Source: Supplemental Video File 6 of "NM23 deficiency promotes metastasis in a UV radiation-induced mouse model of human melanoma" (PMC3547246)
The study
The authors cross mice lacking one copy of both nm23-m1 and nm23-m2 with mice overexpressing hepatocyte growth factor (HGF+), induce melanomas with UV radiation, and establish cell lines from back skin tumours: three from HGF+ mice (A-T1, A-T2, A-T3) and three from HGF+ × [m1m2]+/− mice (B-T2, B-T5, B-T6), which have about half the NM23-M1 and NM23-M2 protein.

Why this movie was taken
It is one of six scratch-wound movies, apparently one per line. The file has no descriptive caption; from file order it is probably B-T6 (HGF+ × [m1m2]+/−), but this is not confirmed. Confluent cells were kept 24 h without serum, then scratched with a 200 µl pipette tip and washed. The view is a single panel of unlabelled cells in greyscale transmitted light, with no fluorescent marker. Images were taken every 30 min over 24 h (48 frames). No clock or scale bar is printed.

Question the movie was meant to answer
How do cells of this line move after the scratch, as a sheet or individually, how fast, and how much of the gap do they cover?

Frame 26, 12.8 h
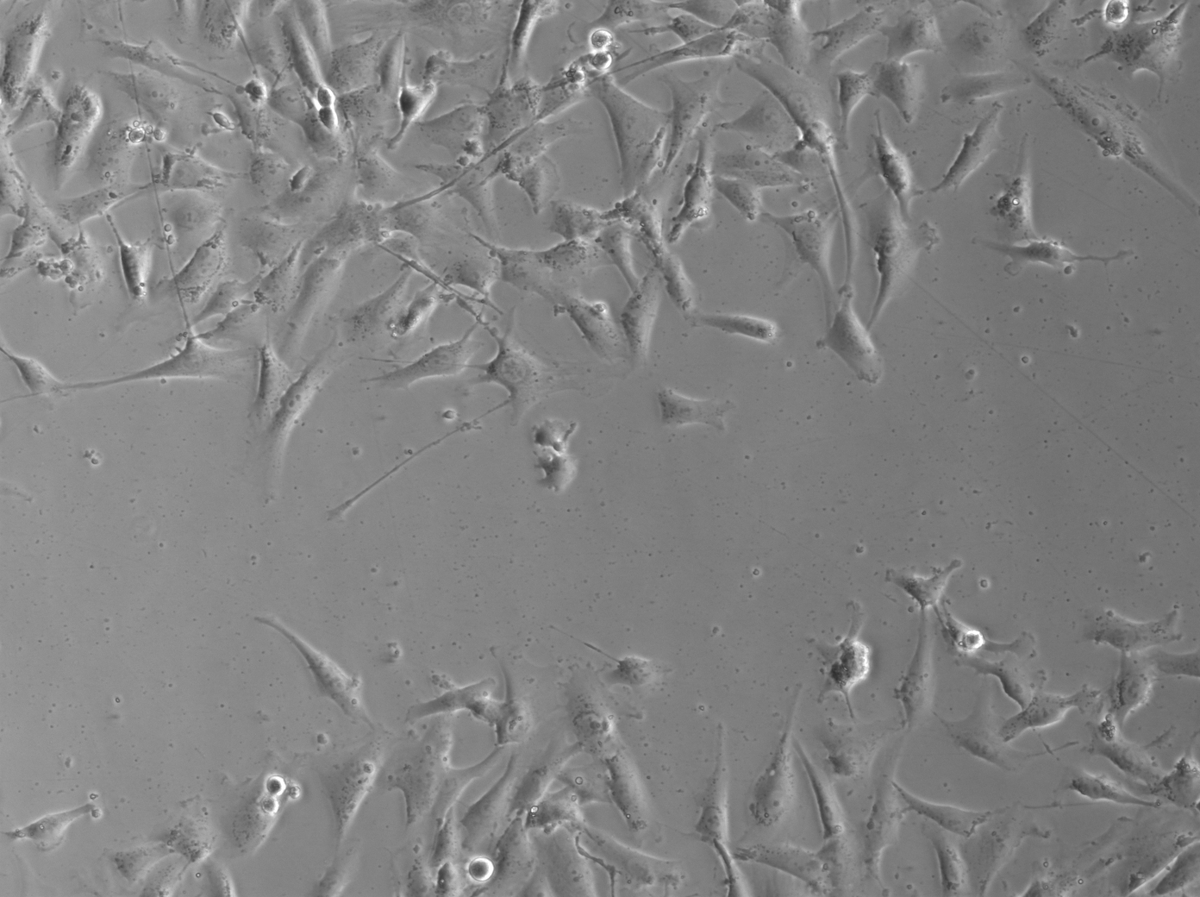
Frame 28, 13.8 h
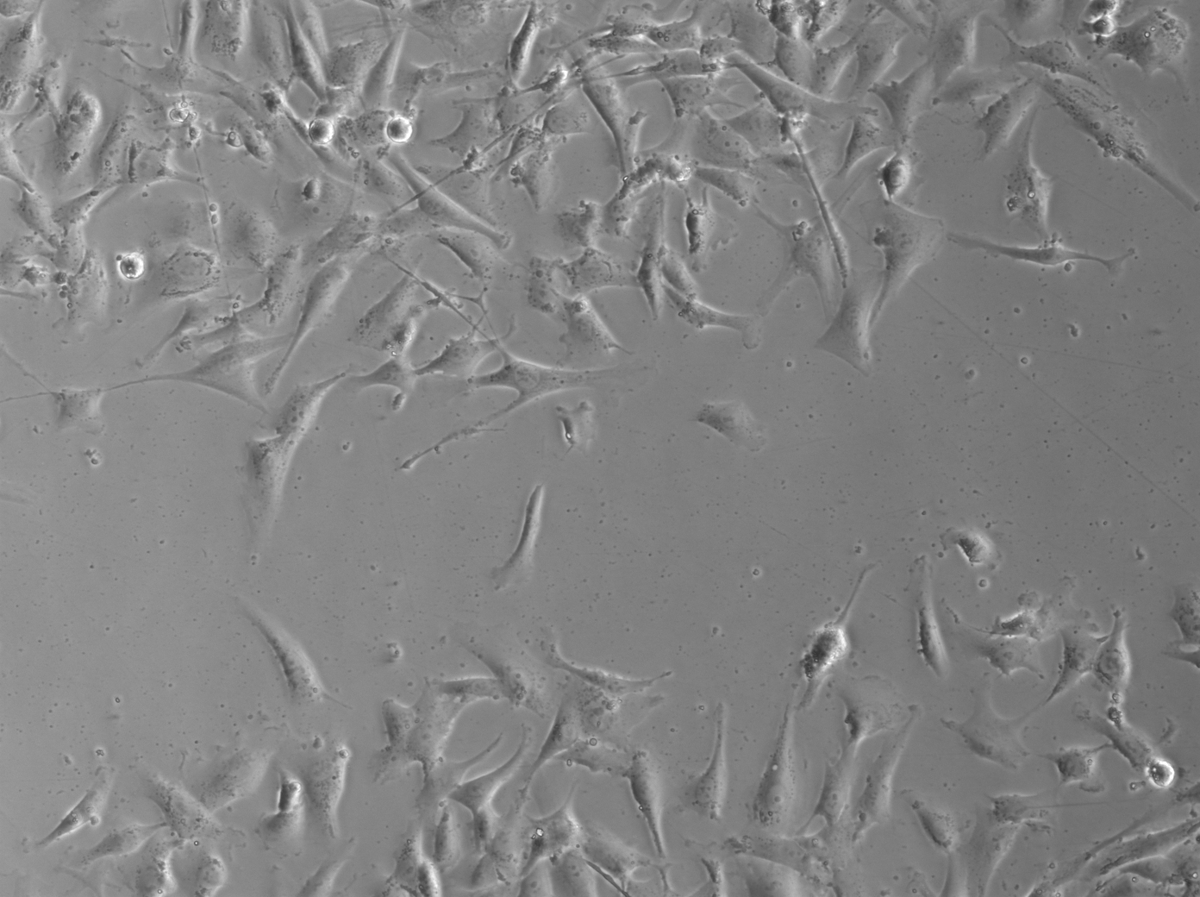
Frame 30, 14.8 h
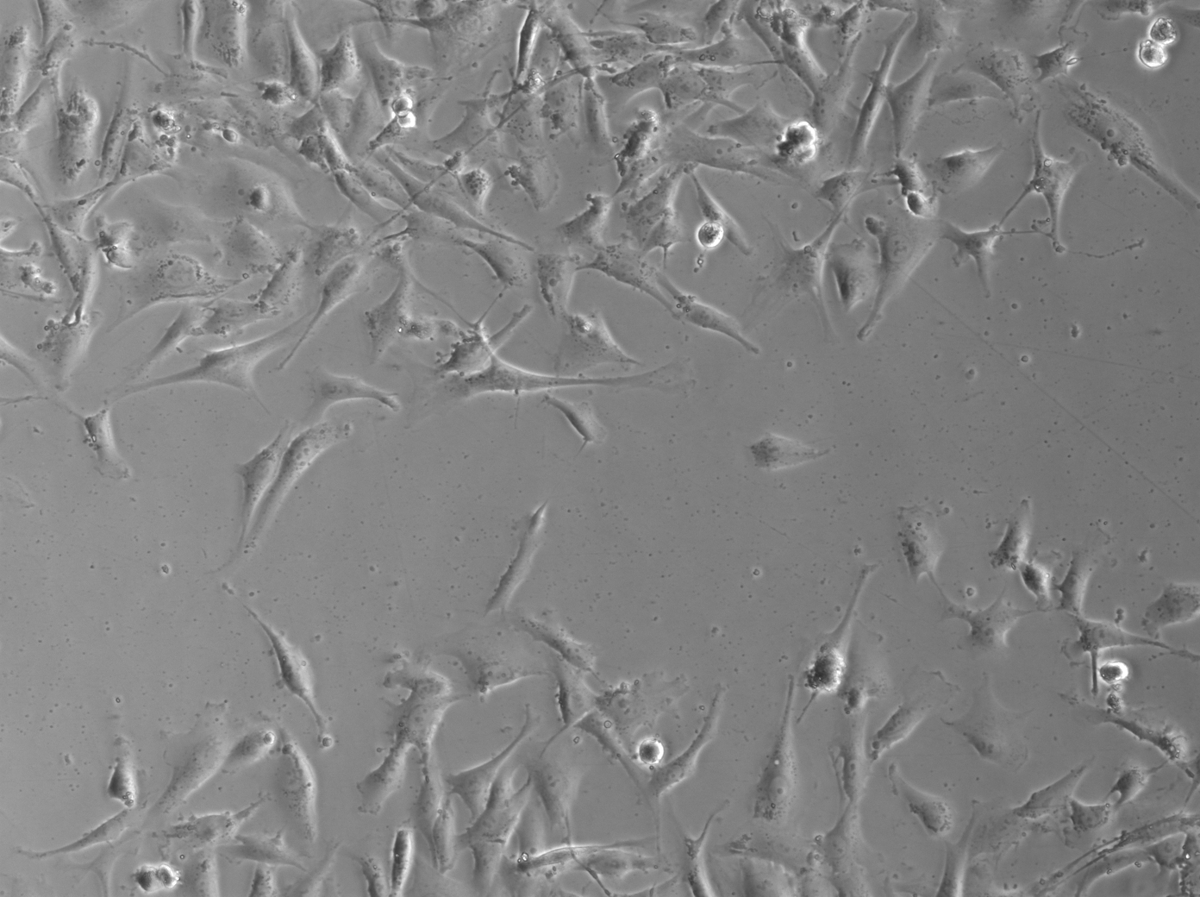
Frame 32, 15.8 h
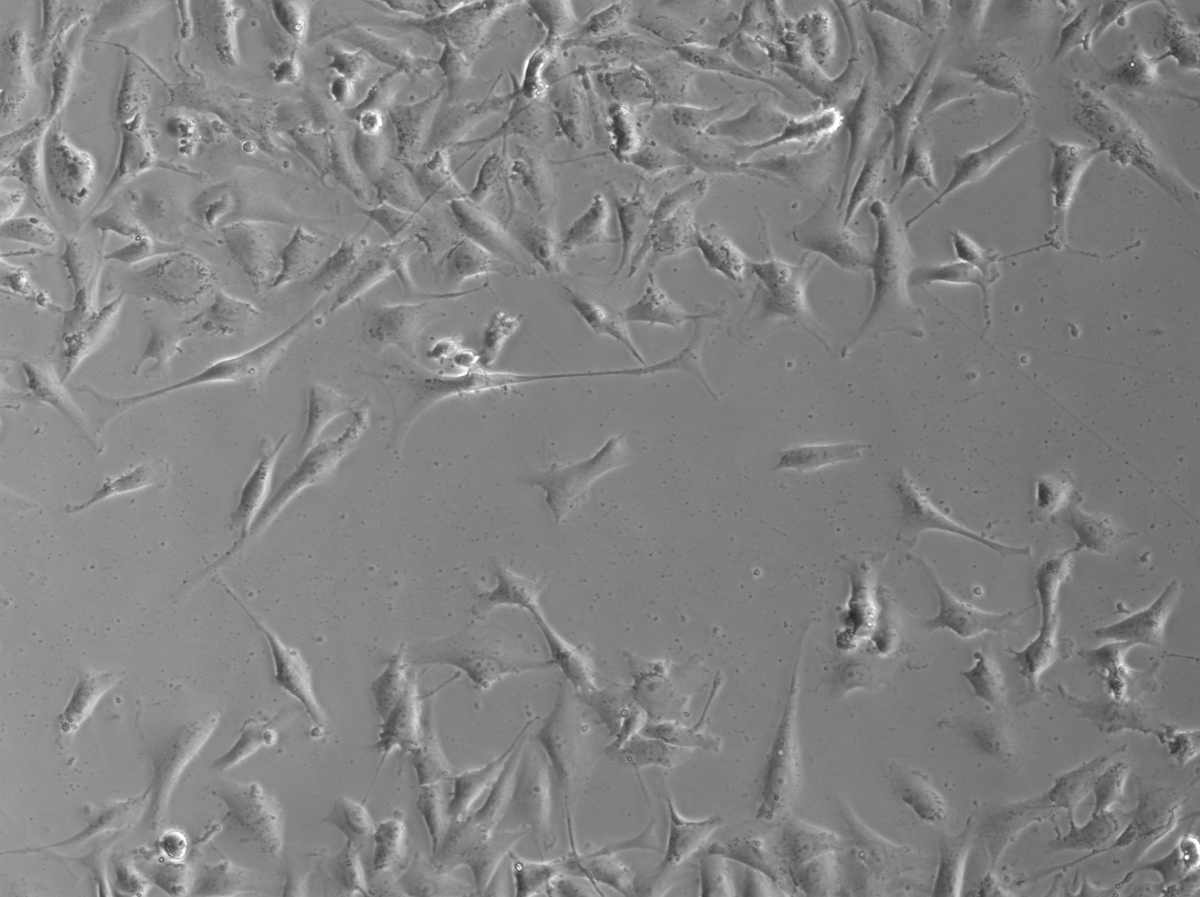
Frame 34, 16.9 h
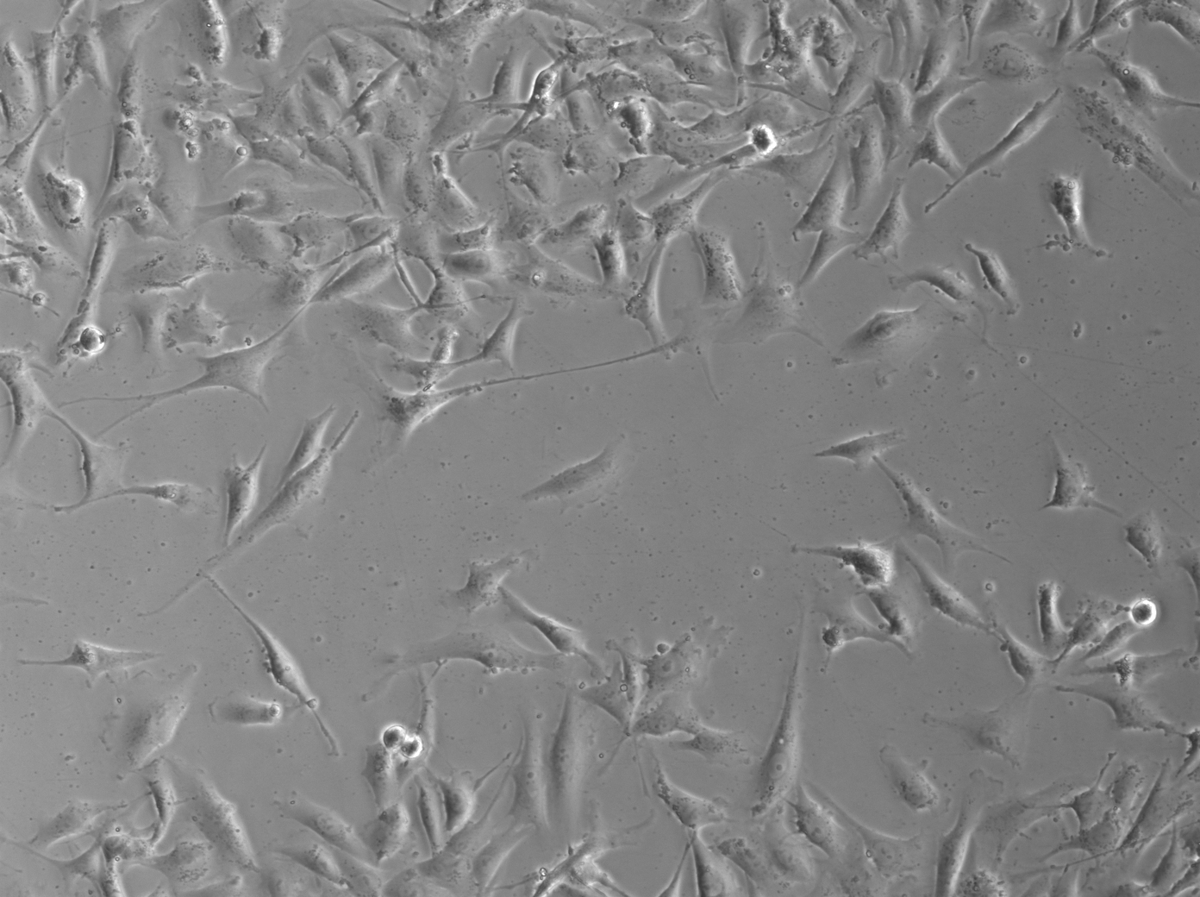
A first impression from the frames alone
Two sister melanoma cells apparently merge back into one about 2.5 h after dividing. Frames: the gap cell rounds at 12.3 h and is a pair at 12.8 h. The sisters move apart, joined by a thin strand at 13.3 h, and each takes up its own migrating shape. They are still two bodies at 15.3 h. At 15.8 h there is one waisted outline, and from 16.3 h one smooth, broad cell with no visible boundary, about as large as both together. It then behaves as one polarised unit. Inference: late cytokinesis regression through a persisting bridge, or true refusion, would make a binucleate migrating cell. Knowledge (recalled, should be verified): Nm23-H1 has been linked to dynamin activation in cytokinesis and to tetraploidy when it is lost, so this would be a relevant phenotype if the line is B-T6, which is unconfirmed. Close overlap, or one sister leaving between frames, remains possible.

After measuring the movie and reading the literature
Two newborn sister melanoma cells may rejoin
In one scratch-wound movie one pair of daughter melanoma cells separates for about two and a half hours and is then replaced by a single crawling cell, but nuclei cannot be seen, size does not prove that it holds both cells, and it was seen once.

The decisive tests are missing or unfavourable, so they come first. Two nuclei could not be shown. No bridge was detected between the sisters in the last two hours before they met, although the same line test finds the visible strand at 13.3 h. And the contrast of the later single cell equals that of one sister, not both: 47.6k against 70.2k for the pair and 47.8k for the lower sister alone at frame 30.

What is seen is nevertheless real. One melanoma cell in the scratch rounds at 12.3 h and becomes a pair at 12.8 h, with a thin strand at 13.3 h. From 13.8 to 15.3 h two separate, attached sisters lie about 40-48 px apart. At 15.8 h one outline occupies their midpoint, with an edge near each old site. There is no splice or drift. Its area, 5,067 px, is near the sum of the sisters (5,702 px), but the lower sister alone had reached 4,576 px and ordinary lone cells reach 5,000 px or more. Neighbours match by eye, with no extra cell, and no later split was noticed, although contacts from about frame 38 limit that.

For this one event I favour rejoining of the sisters, by late regression of division or by re-fusion, at about 50%. Unseen departure of one sister (27%) and close overlap (20%) are serious rivals. The spikes that face each other suggest a tether, but only by eye. Mechanism is untested.

The count is 1 event in 1 of 6 movies. In 19 candidate strips from three B-line movies, one of them this cell's own mother, many were crowded or not divisions; the only cleanly isolated comparison pair, in B-T2, stayed apart. The A-line movies were seen only as overviews. No rate or genotype difference can be stated.

The paper's text and Fig. 5 give migration, closure and speed, and elsewhere DNA repair and mutation; merging sisters and ploidy are not mentioned. The nearest paper I opened filmed spontaneous fusion of cancer-cell pairs at 0.2-0.4% and more after heat; furrow regression to binucleate cells is shown for BRAF V600E and v-Src. No opened paper ties NM23 to cytokinesis (searches 26, 30). What is left as new is one possible example in a line that is probably B-T6. Nuclear and membrane labels every 2-5 min across all six lines would decide it.

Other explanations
(1) One sister spread and the other left or was hidden among neighbours within 30 min: about 27%. For: contrast and area are within one sister's earlier range; lone cells and the mother are 4,000-5,800 px; the lower sister's centroid moved about 64 px from f30 to f31. Against: neighbours match by eye; the body is at the midpoint and reaches both old sites. (2) Close overlap of two cells that then travel together: about 20%. For: no membrane or nuclear marker; rings in f36-f37 cannot be read. Against: one flat outline for hours, no later split noticed; overlap would be expected to keep or add contrast, which fell. (3) Death or detachment of one sister: about 3%; both flat and attached at f31, no debris seen. (4) Splice or drift: under 1%.

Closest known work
Nearest: PMC6721694 (opened): live imaging of MGC-803 and MCF-7 pairs; fusion occurs spontaneously at about 0.2% and 0.4%, and at 6.7% and 4.1% after heat shock, lasting about 123.5 and 46.9 min; its reference list includes a 1979 title on a nuclear thread bridging sister cells before radiation-induced fusion (that paper not opened). Same: two cells become one. Differs: human carcinoma, heat stress, counted; here one unlabelled mouse melanoma pair. PMC9287415 (opened): BRAF V600E in RPE-1, furrow forms then regresses, binucleate cells proven with H2B-GFP. PMC5412395 (opened): v-Src, furrow regression. PMC4910772 (opened): long fibres impede cytokinesis, binucleate cells. PMC13047055 (abstract only): daughter re-coalescence in mouse cells with fused chromosomes. NM23: PMC7109179 (opened) has no match for cytokinesis, tetraploid or ploidy; searches 26 and 30 did not return the recalled Nm23-H1 cytokinesis paper, so the link is unverified. Left as new: at most one possible example in an NM23-reduced mouse melanoma line.

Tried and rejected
Bridge: f27 control found, f28-f31 marginal or null; a second ridge test gave nominal significance but is contaminated by the spike, halos and background ghosts, with nulls taken far from cells, so it is discarded. Contrast sum: came out against two cells, uncalibrated. Area: agrees with the sum but also with one large cell; it varies by a third within one frame for the lower sister (4576 to 3075 px). Nuclei: unresolved. Mitosis finders: the first failed on differently exposed movies, the second also picks non-mitotic cells, so no rate is given. My earlier wording that one event is about the background rate, and that other overlaps part within a frame or two, was not measured and is withdrawn.

